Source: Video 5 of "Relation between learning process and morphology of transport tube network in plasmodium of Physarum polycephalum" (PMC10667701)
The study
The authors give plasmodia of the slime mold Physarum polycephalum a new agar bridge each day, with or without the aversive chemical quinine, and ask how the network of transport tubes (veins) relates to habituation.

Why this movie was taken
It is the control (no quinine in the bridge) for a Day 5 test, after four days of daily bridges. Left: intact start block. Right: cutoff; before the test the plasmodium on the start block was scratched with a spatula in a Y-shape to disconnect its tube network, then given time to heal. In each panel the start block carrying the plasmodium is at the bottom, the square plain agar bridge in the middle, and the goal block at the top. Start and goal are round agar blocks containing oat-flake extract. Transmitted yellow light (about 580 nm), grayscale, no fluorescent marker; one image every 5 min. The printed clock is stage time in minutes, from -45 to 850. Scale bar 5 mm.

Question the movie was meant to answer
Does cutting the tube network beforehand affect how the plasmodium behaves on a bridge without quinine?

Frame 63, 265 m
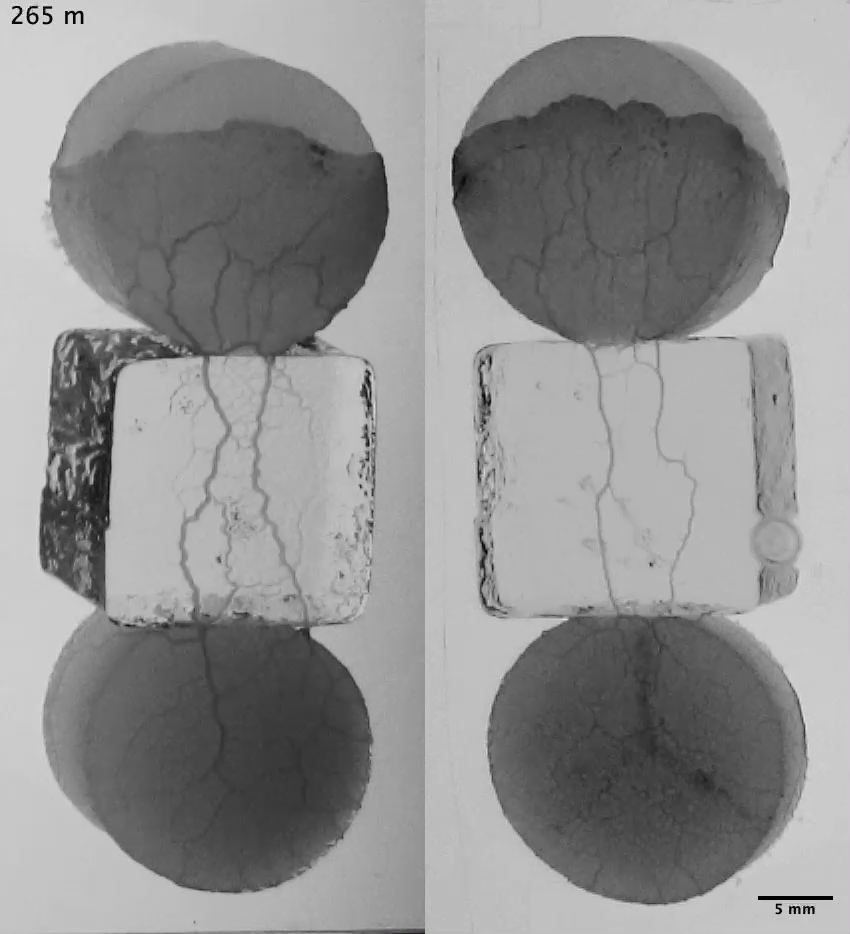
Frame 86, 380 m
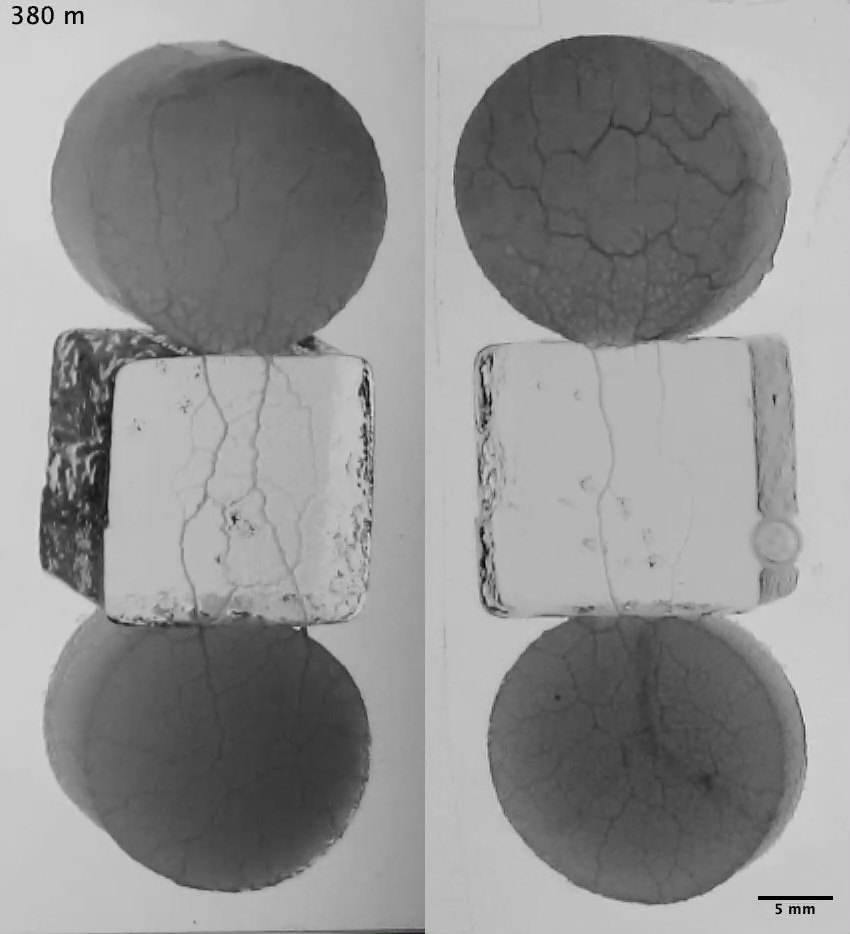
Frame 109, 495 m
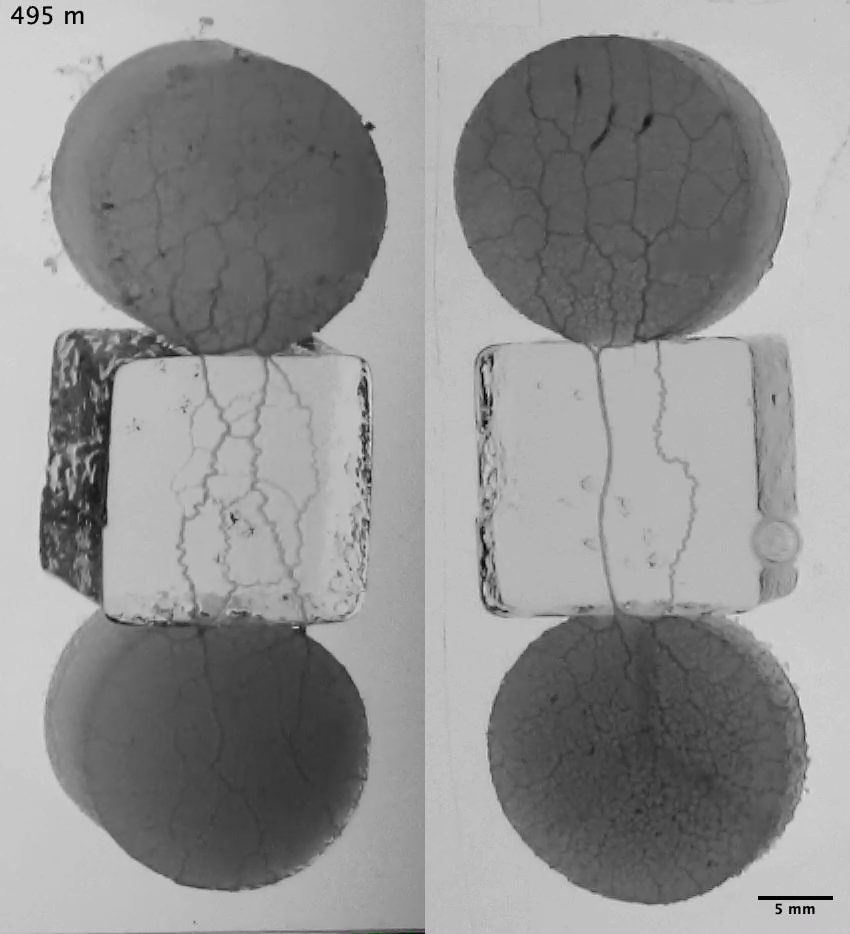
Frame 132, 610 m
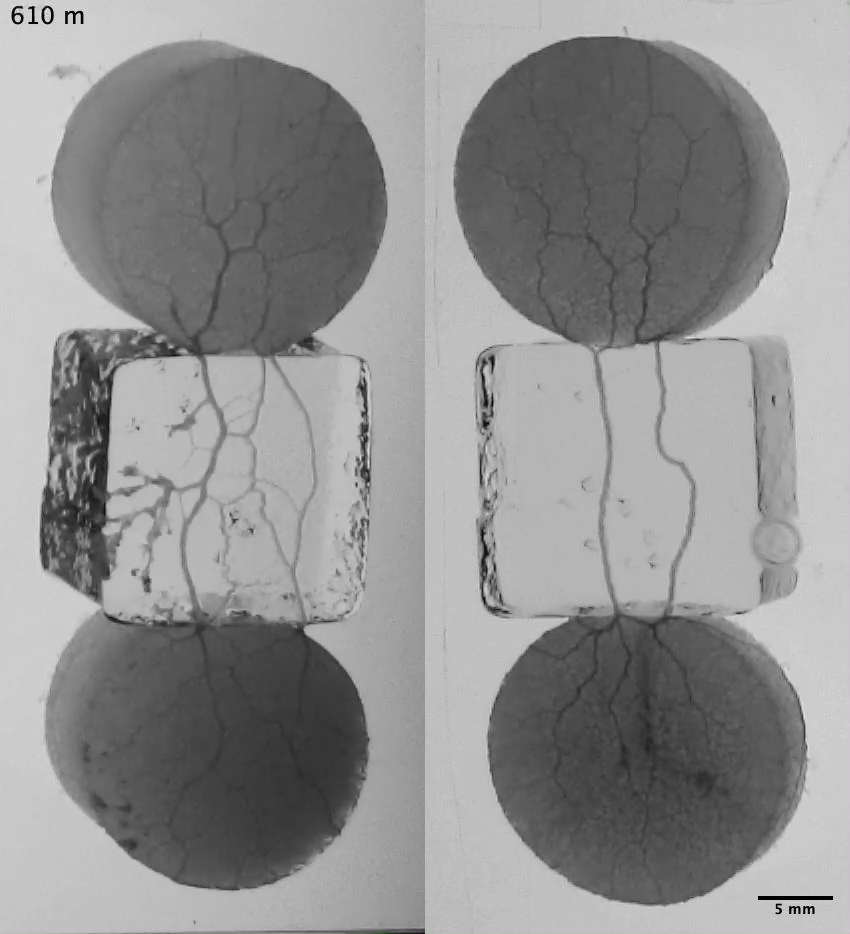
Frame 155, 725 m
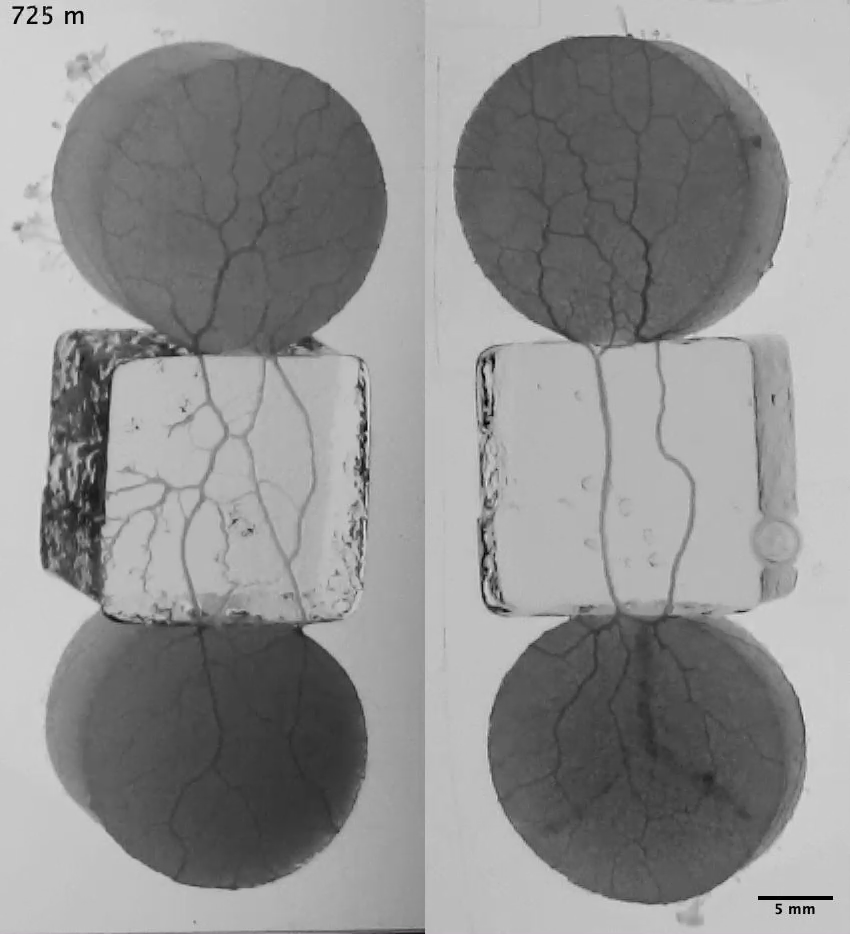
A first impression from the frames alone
Refilling tubes become finely wavy, then straighten. Seen: in the intact cell, thin veins at 440 min are wavy at 465-495 min and smoother by 540-565 min; in the cut cell the right trunk is crinkled at 490-515 min and smooth by 565 min, while the thicker left trunk hardly bends. An earlier jagged phase occurs in the intact cell near 260 min. Inference: tubes that lengthen on filling may buckle between adhesion points, with wavelength set by stiffness and anchoring; later tension or wall remodelling removes the excess length. The selective effect on the recently thin tube fits refilling as the trigger.

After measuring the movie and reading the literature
Slime mold veins crumple while refilling, then straighten
In two slime molds filmed side by side, four of five traced veins got longer relative to their path and crumpled into small bends as they swelled again, then straightened over the next one to two hours while staying thick, but the fifth swelled and stayed straight.

The plasmodium spans the agar bridge with a few veins. While it covers the goal block these veins thin; later they refill. The first reader noted that refilling veins become finely wavy and then straighten. This is real and visible in both plasmodia, in four of five veins I traced, one of them weakly. Its cause is untested: no force, adhesion or faster imaging exists for these veins.

In the cut plasmodium the right vein triples in absorbance cross-section from 440 to 500 min while its contour grows from about 260 to 273 px; it then falls to 247-250 px while remaining thick. In the intact plasmodium two veins roughly double in cross-section as excess length climbs from about 2.6% to 10-11%. One is straight by about 560 min; the other keeps its bends until about 630 min. Frame-to-frame changes in cross-section and excess go together at zero lag in all five veins (rho 0.23-0.69, weakest in the intact right vein) and not between plasmodia. A synthetic control shows the tracer does not confuse thickness with waviness, and the agar shrinks only about 0.2%.

I infer that a swelling vein also lengthens and, held at its ends, buckles; tension or remodelling later removes the slack. Several results limit this. The left vein of the cut plasmodium had been similarly thin and also swelled, yet straightened (1.0% to 0.2%), so neither filling nor thinness decides who crumples. Over the whole record area and excess correlate negatively in all five veins, because they end thick and straight. A thick intact vein zigzags again after 720 min. Images are 5 min apart while contractions take about 50-80 s, so the fast coupling may partly be contraction phase sampled slowly. Both plasmodia peak at 495-500 min in one chamber, so a shared trigger is possible.

By eye, wavy veins recur in two of three bridge movies: the Day 1-4 control and, as a coil, one Day 1 quinine panel. They are absent in two Day 5 quinine panels whose veins do not refill. One control vein crumples without obvious thickening, and the quinine coil persists as its tube fades.

The source text I read, its supplement and Figures 2, 3 and 9 neither describe nor plot this; Figure 9B shows a kinked vein without comment. The last third of the text was only word-searched. Seven searches found no report in Physarum, but no comparator was opened; buckling is known for arteries from an abstract. I rate it a genuine effect with an unproven mechanism: a new case of a known kind.

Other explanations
Probabilities are for each as main cause; 1 and 2 can coexist with the main explanation.
1) Contraction phase under aliased sampling (20%). Frames are 300 s apart; thickness oscillates at about 0.08-0.13 rad/s, 50-80 s. For: zero-lag coupling of width and length. Against it as the whole story: waviness builds over about 10 frames in several tubes and then stays low for an hour or more. Not testable without faster frames.
2) Shared environmental trigger such as airflow or humidity (15%). For: both plasmodia peak at 495-500 min, filmed in one chamber on one day. Against: bumps in IL and IM near 265 and 365 min lack a clear CR partner; no fast cross-panel coupling.
3) Flow-driven meandering (5%). Against: bends stay in place and amplitude reverses.
4) Agar bridge shrinkage squeezing tubes (under 3%). Against: about 0.2%, monotonic, against 7-11% reversible excess.
5) Tracing or compression artefact (under 3%). Against: visible; synthetic control flat.

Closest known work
The only paper opened is the source, PMC10667701: it films the event and, in what I read, does not describe it. No independent comparator was opened; these were seen as titles and abstract openings only:
PMC10234634, vein fate in Physarum: growth and shrinkage of veins; no length or bending in the abstract shown.
PMC11528663, vein diameter and contraction: diameter, no buckling mentioned.
PMC13635908, circumferential actin in Physarum tubes: contraction machinery, no lengthening mentioned.
PMC8414815, bent buckling of arteries and tortuosity: same kind of instability; theory and simulation of arteries.
From memory, untested: classic work on isolated Physarum strands reports radial and longitudinal contraction, which would make coupled lengthening expected.
Left as possibly new: the transient crumpling and later straightening of refilling veins in a live network, with its failure in one equally swelling vein. Seven searches found no such report; the older literature is largely outside this index.

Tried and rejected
Agar shrinkage, codec refresh and tracer bias were tested and rejected. The reader's stiffness or thickness rule was not supported (CL). Bend wavelength: the spectral centroid (about 14-24 px) was dominated by large corners and showed no usable trend, so no wavelength claim is made. Onset order: in CR excess creeps from 2.6 to 3.4% before area moves (430-450 min), too small to call a lead. Tracing in other movies returned no output, so those comparisons are visual. Not run for lack of calls: a repeat of that trace, the rest of the source text, Figure 1, and opening a comparator paper.

